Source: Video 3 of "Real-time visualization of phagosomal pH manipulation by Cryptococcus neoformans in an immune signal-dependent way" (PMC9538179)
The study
The authors label yeast cells with a pH-sensitive dye, add them to human macrophages differentiated from the THP-1 monocytic line with PMA, and film uptake and the pH around the fungus by time-lapse microscopy. They compare fungal species and macrophage activation states.

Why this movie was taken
It is one of several example videos of single internalization events, here with Cryptococcus neoformans (KN99α, serum-opsonized). The fungus expresses cytoplasmic mCherry (red), which marks it whatever the pH. Its surface carries pHrodo Green (green; non-fluorescent at neutral pH, brighter as pH falls towards 4), so red and green together can look orange to yellow. The macrophages appear in the grey transmitted-light image. Single merged panel, 40x objective, one frame every 3 min; the printed number is time in minutes (0 to 129). Scale bar 10 µm, according to the legend for the matching stills. The macrophage activation state for this video is not stated; it is probably unstimulated (M0).

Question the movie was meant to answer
How does the pH around the fungus behave over time during and after uptake by a macrophage?

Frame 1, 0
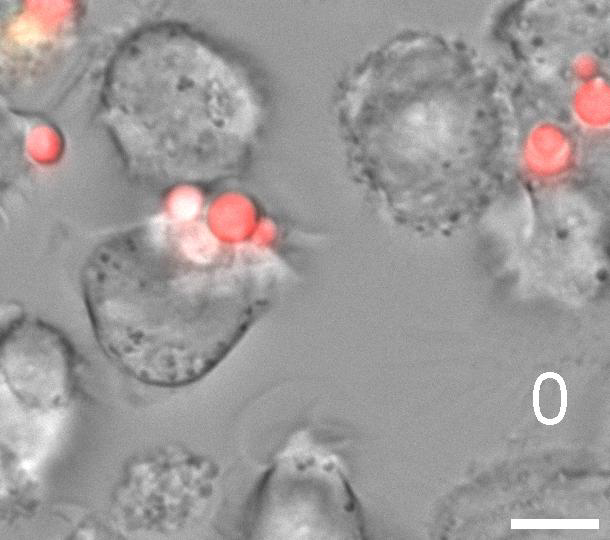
Human THP-1 macrophages are meeting serum-opsonized *Cryptococcus neoformans*. Serum leaves complement fragments on the fungal surface, which macrophage receptors such as CR3 normally bind. Actin then drives the membrane around the yeast and seals it into a phagosome. As that compartment fuses with endosomes and lysosomes, V-ATPases pump in protons and the lumen usually turns acidic within minutes to tens of minutes. In other work, *Cryptococcus* survives in acidic phagosomes but can also damage or incompletely acidify them, so the course of pH is not a given. Here mCherry shows where each yeast is, and pHrodo on its surface reports the pH just outside it.

At time 0 most yeasts still sit in near-neutral surroundings, since they show mCherry without evident pHrodo. A cluster of round cells, with a smaller one that is probably a bud or daughter, lies against the ruffled edge of a central macrophage; their pale centres are probably transmitted light, not acid. Another yeast touches a macrophage at the left edge. Contact is clear, but enclosure cannot be judged, and the yeasts overlying the macrophages at right could be bound or in newly sealed phagosomes. Only the upper-left group combines both signals, so at least one yeast there has probably already been internalized and acidified.

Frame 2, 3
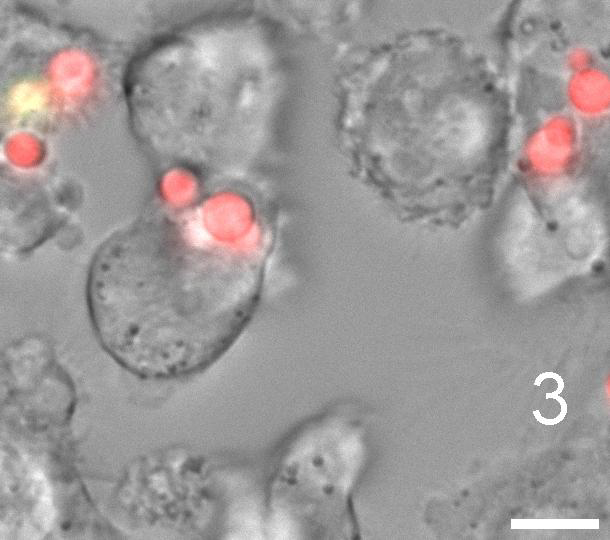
The central macrophage is drawing its membrane around the yeast cluster. The ruffled, veil-like edge has become a smoother margin that runs up the side of the large yeast, with a thin contour arching over it. This fits an actin-driven phagocytic cup advancing within three minutes, but the neighbouring macrophage now presses against the same yeasts, so that contour could belong to either cell and sealing cannot be judged. The yeasts still show mCherry without evident pHrodo, so they are either still open to the medium or too newly enclosed for proton pumping to register. The smaller round yeast has lost its pale centre, which supports reading that as transmitted light.

The upper-left pair has shifted together by several micrometres, probably carried by one moving macrophage. They now resolve into one pHrodo-bright yeast and one showing mostly mCherry. If both are inside, their compartments are acidifying independently; alternatively, the second is only surface-bound.

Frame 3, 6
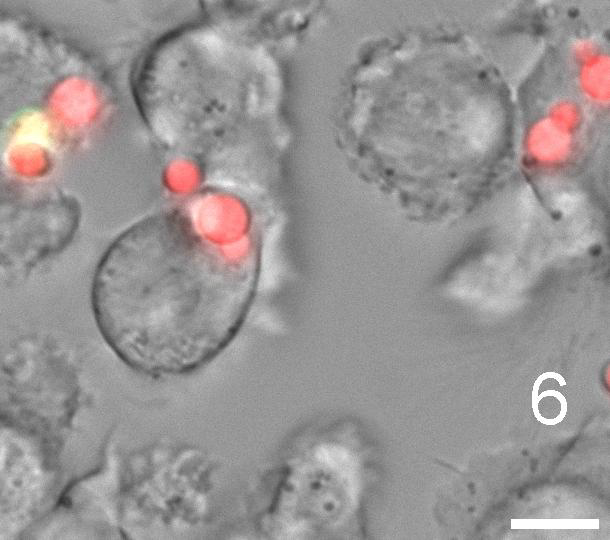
The central macrophage now appears to have most of its membrane around the large yeast. A dark contour hugs the yeast's outer side and seems to continue into the macrophage's own margin, which makes this cell the likelier owner of the contour seen at 3 min. The smaller cell attached to that yeast, probably its bud, lies within the same outline. This fits a late phagocytic cup or a just-closed phagosome. Neither cell shows evident pHrodo, so there is no sign yet of acidification, and sealing remains unproven. The separate small yeast stays in the gap between the two macrophages, probably only surface-bound.

At upper left, the pHrodo-bright yeast and its mCherry-dominant neighbour have moved together another 3–4 µm, consistent with cargo of one advancing macrophage, and now reach the left-edge yeast. That yeast looks more orange, but the overlapping pHrodo glow could explain this, so it is not clear evidence of new acidification.

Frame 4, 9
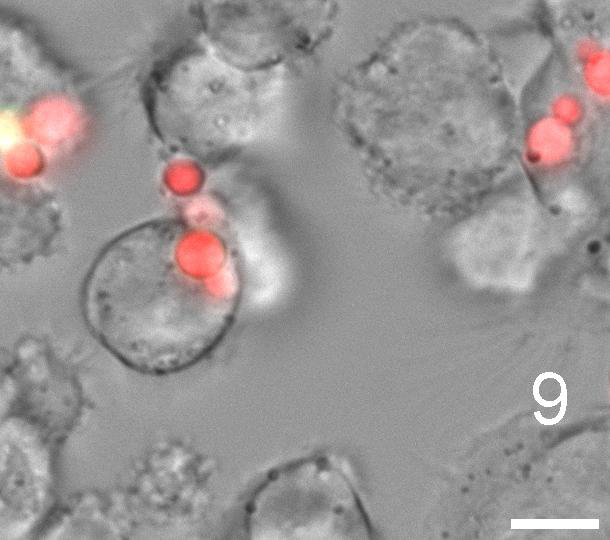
The central macrophage has pulled the large yeast and its attached bud about 5 µm inward, while its stretched top has retracted into a nearly round outline that now holds both. Yeast that moves with the cell body like this has probably been internalized, with actomyosin contraction drawing the new phagosome in, although a deep cup that is still open remains possible. The large yeast looks slightly more orange and has a faint pHrodo-like rim, perhaps the first sign of acidification. Sharper focus could also produce this, so the rim needs to persist and brighten.

The inward pull uncovers another pale, out-of-focus yeast left between the two macrophages. It probably overlapped the large yeast at 6 min, so the outline seen then did not enclose the whole cluster. The separate small yeast has barely moved and shows no evident pHrodo, consistent with surface binding.

At upper left, the pHrodo-bright yeast and its neighbour again move together, while the left-edge yeast stays nearly still, so it is probably held separately.

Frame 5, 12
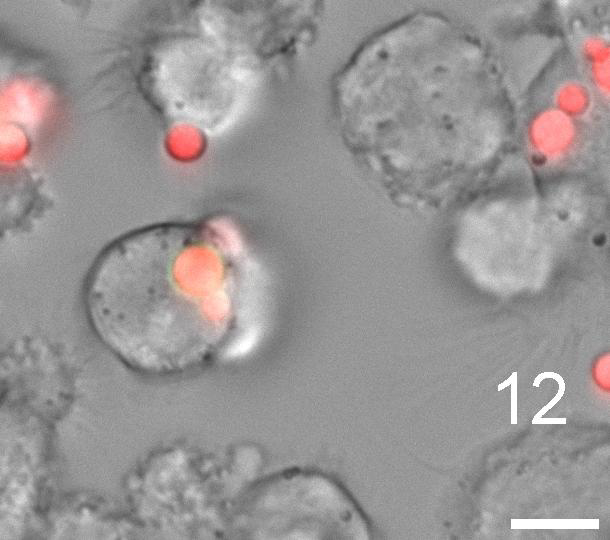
The phagosome around the large yeast is now acidifying. The faint pHrodo rim suspected at 9 min has persisted and strengthened, and the whole yeast has turned orange because dye on its upper and lower surfaces adds to the mCherry. This drop in pH supports a sealed compartment, since protons pumped into an open cup would escape. If closure fell between about 6 and 9 min, acidification began within minutes, probably through V-ATPase delivered by early endosome fusion. The yeast has also moved another 2 µm inward. Its attached bud looks oranger too, but the mother's glow could contribute.

The separate small yeast serves as a natural control. It travels about 4 µm with the upper macrophage as the two macrophages part, so that cell holds it, yet it shows no evident pHrodo and is probably still surface-bound. The out-of-focus yeast stays at the central macrophage's edge.

The left-edge yeast now shifts with its neighbour, which weakens my reading that it was held separately.

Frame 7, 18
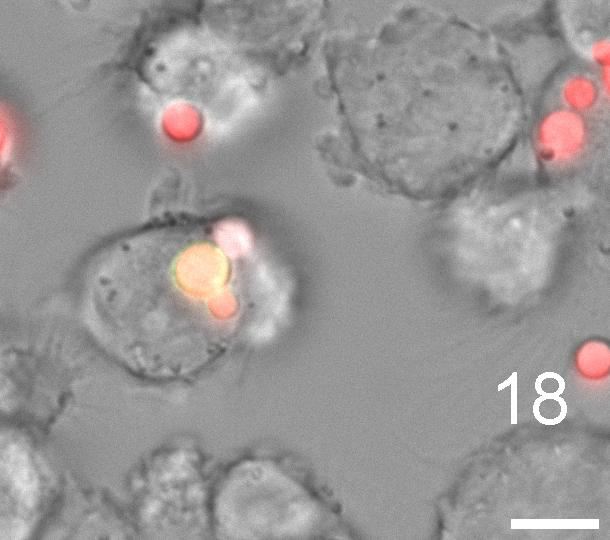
The large yeast's phagosome keeps acidifying, with its pHrodo signal climbing steadily from 12 to 18 min until the yeast turns from orange to yellow-orange. The yeast has almost stopped moving and untouched yeasts show no similar shift, so a change of focus or exposure is an unlikely cause. Proton pumping is probably outpacing leak as endosomes, and perhaps the first lysosomes, fuse with the compartment; so far nothing suggests that *Cryptococcus* is blocking this.

The attached bud brightens in step with its mother, roughly doubling its pHrodo signal over these six minutes while staying somewhat dimmer. The mother's glow does not reach that far on her free side, so the bud probably carries dye of its own and shares her acidic compartment. Its lower signal need not mean a different pH: a bud is smaller and builds new wall, so it may simply carry less dye.

The macrophage sends a small ruffle out from its upper edge, so its cortex remains active. The yeast at its margin shows no evident pHrodo. Nor does the one held by the upper macrophage, although that cell now spreads around it, perhaps beginning a cup.

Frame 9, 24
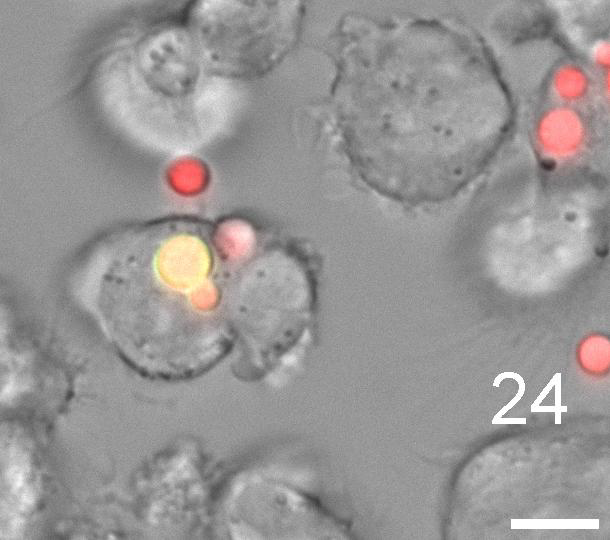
The large yeast's phagosome is still acidifying: pHrodo on its surface keeps rising and the yeast is now mostly yellow, so proton delivery still outpaces leak about 15 minutes after the first hint of acid. Its bud remains dimmer but keeps brightening in parallel with its mother. That fits less dye in the same acidic compartment, with little contribution from the mother's glow. Both have shifted about 2 µm together within the cell.

The same macrophage also seems to be competing for a second yeast. Its ruffle lengthened toward the yeast on the upper macrophage, then disappeared as that yeast moved about 6 µm toward the central cell, fastest in the last three minutes. Probably the protrusion bound the yeast and retracting actin pulled it in, although the upper macrophage could have released or pushed it. This weakens my suggestion that the upper cell was forming a cup. The yeast shows no pHrodo, nor do those over the right-hand macrophage, consistent with being outside or in non-acidified compartments.

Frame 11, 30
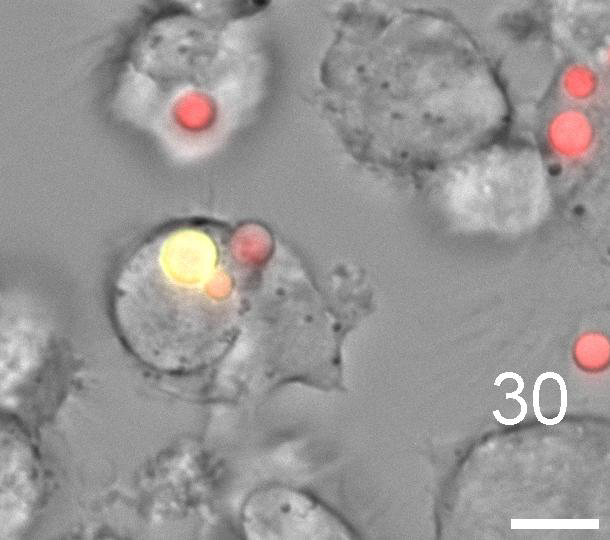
The upper macrophage has won back the contested yeast. The yeast edged slightly closer to the central macrophage until 27 min, while the upper cell stretched to a point against it, then it jumped about 8 µm back over the upper cell by 30 min. A firm bond to a contracting actomyosin cortex would explain this recoil. The fine strand still spanning the gap is probably a membrane tether, so both cells may have gripped the yeast. This corrects my earlier idea that the central cell was reeling it in. With no pHrodo signal, the yeast may lie on the upper cell or in a new, non-acidified phagosome.

The large yeast's phagosome acidifies further, gaining pHrodo at a similar pace before and after 27 min, so there is still no sign of leak or arrest. The merged signal is nearing display saturation, which could hide a later plateau. Its bud remains dimmer, consistent with sparse dye.

The neighbouring macrophage spreads and ruffles beside the marginal yeast, which shows no evident pHrodo.

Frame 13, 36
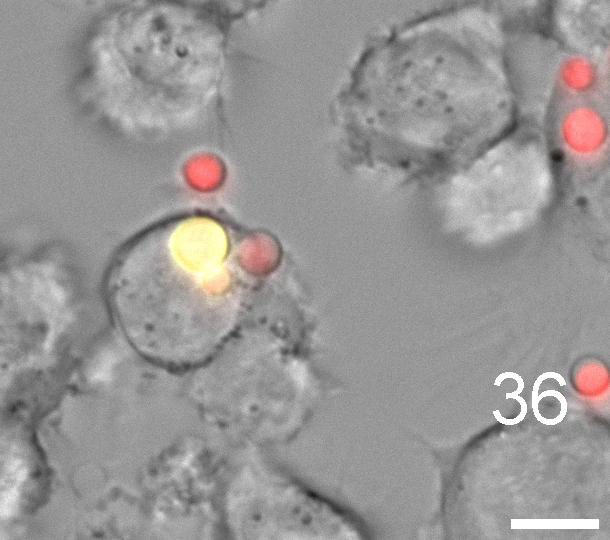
The contested yeast has slipped back to the central macrophage's side, so the upper cell's recapture was only temporary. By 33 min the yeast reaches the upper cell's edge, joined to the central cell by a thicker strand. By 36 min it has moved about 7 µm in all and sits in open medium 2–3 µm from the central cell, while the upper macrophage has withdrawn and left a thin, probable retraction fibre. The simplest explanation is a membrane tether from the central cell shortening under actin-driven pull, though loss of the upper cell's grip could contribute. I can now drop the possibility that this yeast was already in a phagosome, and its lack of pHrodo signal fits an external position.

The large yeast's phagosome stays strongly acidic, but near-saturation hides whether pH is still falling. Its bud turns yellower, supporting sparse dye in shared acid, although the mother's glow overlaps it. The neighbouring macrophage draws away, while the marginal yeast stays with the central cell without evident pHrodo.

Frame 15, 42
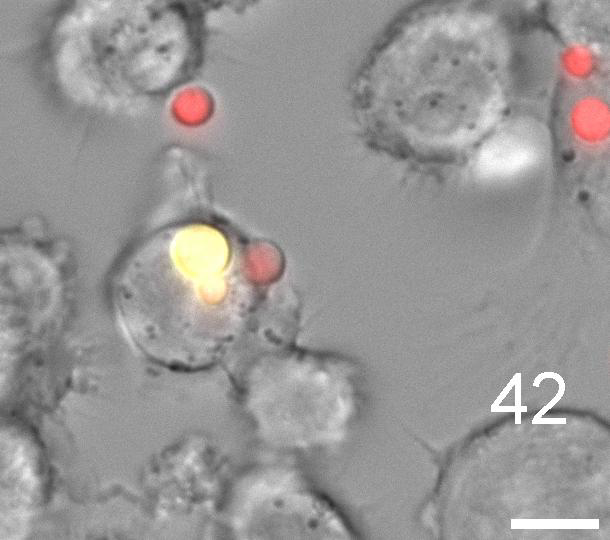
The upper macrophage is hauling the contested yeast back. The yeast travels about 3.5 µm toward it by 39 min and another 4 µm by 42 min, ending at that cell's edge. At 39 min a fine strand still runs from the upper cell to the yeast, so what I called a retraction fibre was probably a load-bearing tether that shortened as the cell contracted and moved away. The central macrophage responds, or at least coincides, with a new ruffled protrusion that reaches about 8 µm toward the yeast but stops roughly 2 µm short. Rapid actin polymerization probably drives it, but aim cannot be told from chance. Without pHrodo signal, the yeast is most likely still bound outside.

The large yeast's phagosome stays strongly acidic with no visible loss of pHrodo, which argues against major leakage, although saturation could hide modest pH changes. Mother and bud shift inward together by about 1 µm. The marginal yeast remains without evident pHrodo, so holding a yeast at the surface for over 30 minutes has not led to detectable acidification.

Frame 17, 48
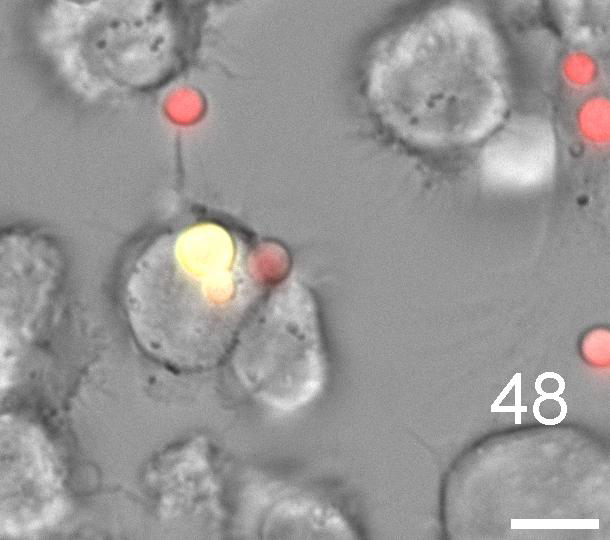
The central macrophage has kept hold of the contested yeast even though its broad protrusion failed to reach it. The ruffle collapses by 45 min and leaves a fine strand, and by 48 min a straight tether, about 7 µm of it clearly visible, runs from that cell to the yeast. Filopodial tip contact is possible, but a membrane tether drawn out as the ruffle retracted also fits. The yeast moves only about 1 µm, alongside the upper macrophage, so that cell's grip is probably the stronger. It shows no pHrodo, as expected of a yeast pulled on from outside.

The neighbouring macrophage reverses its withdrawal. It draws in its lower body, most of it after 45 min, and rounds up against the central cell, so the marginal yeast now lies where the two cells meet, still without evident pHrodo.

The large yeast's phagosome stays strongly acidic. Its bud is yellower where it joins the mother, consistent with shared acid, though spillover from the mother remains possible. At the right edge a yeast without pHrodo is back in view by 45 min. It had already hovered there in open medium from about 12 to 36 min, so it is not a new arrival and is apparently unbound.

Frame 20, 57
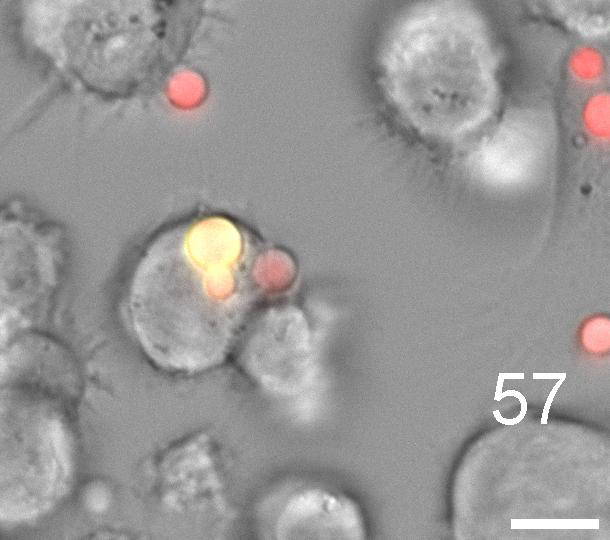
The large yeast's phagosome remains acidic, but its pHrodo signal shows a first hint of decline. The yeast is near-saturated until 51 min, then shifts toward golden by 54 and 57 min with a distinct pHrodo rim, while mCherry persists. If this continues, proton leak may be outpacing pumping, and in other work *Cryptococcus* does permeabilize phagosomes. Dye bleaching or degradation, or a focus change as the yeast moves about 1 µm closer to the cortex, could look similar. No abrupt loss suggests rupture.

The central cell's tether is gone by 51 min, so its grip seemed to have failed. Yet the contested yeast swings about 4 µm toward that cell by 54 min, then about 5 µm back to the upper macrophage's edge by 57 min. A remaining strand could have pulled and then released it, with the upper cell's tether recoiling. It shows no evident pHrodo.

The neighbouring macrophage throws out a broad veil by 54 min and partly withdraws it by 57 min, without visibly engulfing the marginal yeast, which remains without evident pHrodo.

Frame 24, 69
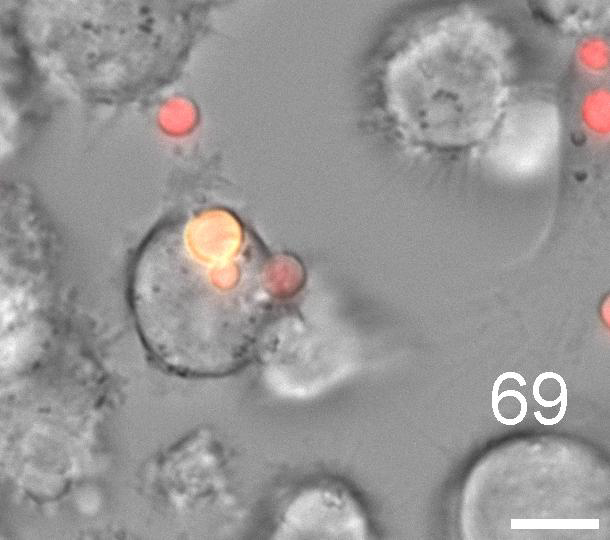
The large yeast's phagosome is losing acidity signal, turning the hint at 57 min into a sustained trend. Its pHrodo falls in every frame, by about a quarter from 57 to 69 min, as the yeast shifts from golden to orange-salmon. Its mCherry persists and a pHrodo rim remains, so the dye is still on the wall and the fungus is not obviously lysing. Rising pH fits proton leak outpacing V-ATPase pumping through a damaged or stretched membrane, as *Cryptococcus* phagosomes show in other work. The even, graded fall argues against sudden rupture. Dye breakdown remains possible, but bleaching alone is less likely, since acid-exposed yeasts in another movie of this series, also taken every 3 min, stay bright for over an hour. The bud also loses yellow, consistent with a shared lumen.

The central macrophage sends a new ruffle toward the contested yeast by 66–69 min. A fine strand still spans the gap at 66 min, and the yeast moves about 2.5 µm closer after that, probably under tension. Neither it nor the marginal yeast shows evident pHrodo.

The neighbouring macrophage rounds up, then spreads a veil away from the central cell.

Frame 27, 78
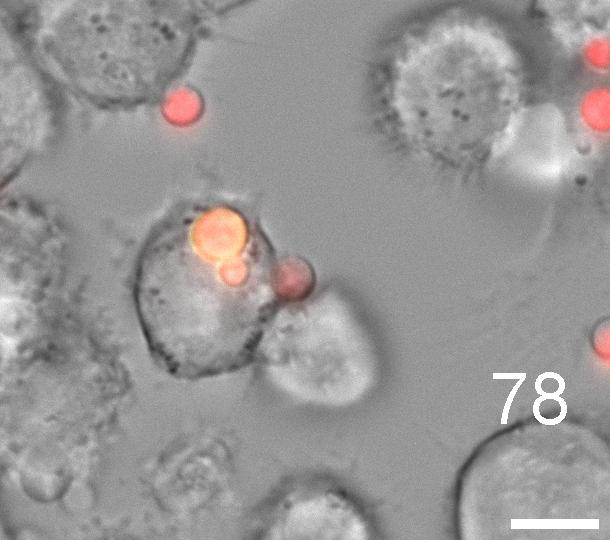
The large yeast's phagosome keeps losing acidity signal, but gradually. Its pHrodo slips from golden-orange at 69 min to orange-salmon by 78 min, with a thin rim remaining and mCherry steady. That fits a compartment still enclosed and partly acidic, its proton pumps no longer fully offsetting leak, rather than one that has burst open. Bleaching or dye breakdown could also give this slow decline, so pH cannot be read directly. The junction with the bud loses yellow too, as expected if both share one lumen, although less spillover from the mother would look the same.

The central macrophage again fails to capture the contested yeast. Its ruffle shortens by 72 min and has largely collapsed by 75 min, while the yeast drifts about 1 µm to the upper cell's edge, probably under that cell's pull. It shows no evident pHrodo.

The neighbouring macrophage withdraws its veil and rounds into a smooth oval by 78 min, probably by cortical contraction. The marginal yeast shifts outward with the two cells, still without evident pHrodo and probably uningested.

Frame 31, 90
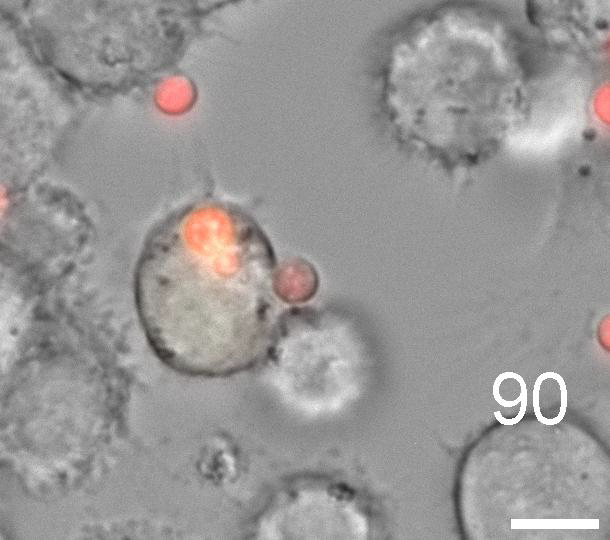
The large yeast's phagosome probably loses integrity between 84 and 87 min. Its pHrodo declines only slightly until 84 min. Then, within one frame, the smooth pHrodo rim breaks up, the yeast turns mottled and its outline shrinks by about 8%, while a faint haze in both the pHrodo and mCherry channels fills the macrophage and persists at 90 min. Neighbouring cells stay equally sharp and gain no haze, so a focus or exposure change is unlikely. In other macrophages *Cryptococcus* phagosomes often become permeable suddenly (PMC2920849). A tear here would let dyed wall or capsule material, and perhaps mCherry from a damaged yeast, reach the cytoplasm.

A full collapse of acidity is not shown. The signal over the yeast falls only about a tenth, although overlying haze could mask a larger loss. Summed over the whole host, pHrodo-channel signal even rises by more than half, which dye released into near-neutral cytosol would not easily produce. Autofluorescence of an injured host is therefore a real alternative, although its outline stays intact. The yeast's mCherry remains bright, but display saturation could hide some loss.

The contested yeast drifts about 2 µm toward the central cell by 84 min, then about 3 µm back by 90 min, so the upper cell still holds it. The neighbouring macrophage rounds up further, and the marginal yeast still shows no evident pHrodo.

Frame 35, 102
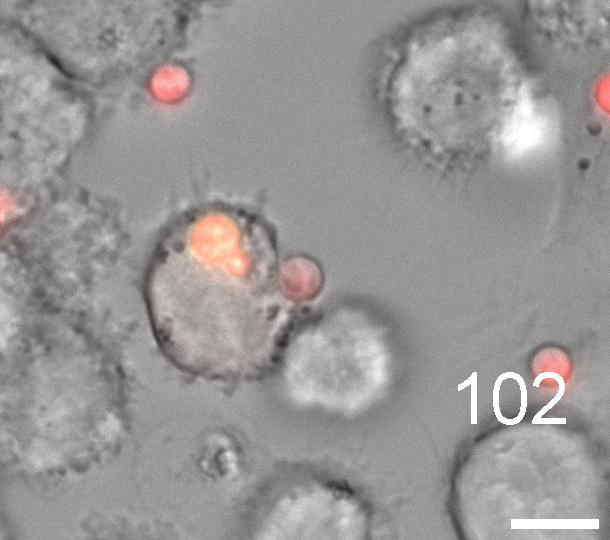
The large yeast's surroundings show no clear recovery of acidity. The signal over the yeast stays flat from 90 to 102 min, the smooth pHrodo rim does not return, and only the mottling eases, so there is nothing yet to suggest that the phagosome has resealed and resumed net acidification. Nor does the yeast go dark: in another movie of this series, *Cryptococcus* expelled from its host loses nearly all its pHrodo signal in one frame. The signal that remains here therefore argues against complete neutralization, unless haze lying over the yeast supplies much of it. The yeast keeps its mCherry and its smaller outline.

The macrophage's haze changes character. Its pHrodo component more than halves while its mCherry component fades much less. Dye that is diluted, degraded or neutralized in the cytosol beside escaped fungal mCherry would do this, but fading autofluorescence could too. The cell keeps an intact outline with fine surface projections.

A strand joins the central cell to the contested yeast at 93 min and is lost by 96 min, after which the yeast drifts about 1 µm away. The neighbouring macrophage extends away from the central cell, then rounds up, leaving the marginal yeast still without evident pHrodo. The yeast at right travels several micrometres after 96 min toward the lower-right macrophage, perhaps tethered or drifting.

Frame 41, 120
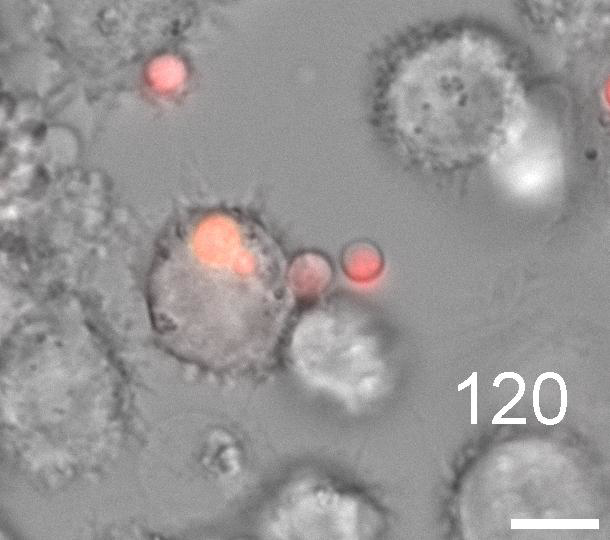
The large yeast's phagosome shows no re-acidification and instead loses more acidity signal. pHrodo holds until about 105 min, then falls by roughly 30% by 120 min, in the bud as well, leaving a more uniform salmon yeast. Fading haze over the yeast accounts for some of this fall. The remainder could be a further rise in pH as leak exceeds pumping, or loss of dye. Mother and bud keep strong mCherry, so neither has obviously emptied.

The host's haze turns pinkish because its pHrodo component nearly disappears while its mCherry component stays steady. Leaked fungal mCherry could explain this. Autofluorescence remains possible, but a macrophage at left that begins to bleb by 120 min has no such haze, so cell stress alone need not produce it. The host stays rounded with short projections and sends out no large ruffles, so its motility has probably declined.

The right-hand yeast, lacking flagella, must be carried passively. It travels about 30 µm, pauses around 108–111 min, then turns, passes the neighbouring macrophage's edge and ends beside the marginal yeast. Medium flow is the simplest explanation, though an unseen tether is possible; simple contact did not capture it. Both yeasts show no evident pHrodo, nor does the contested one. At the left border, a yeast with modest pHrodo signal comes into view at 105–108 min, probably internalized.

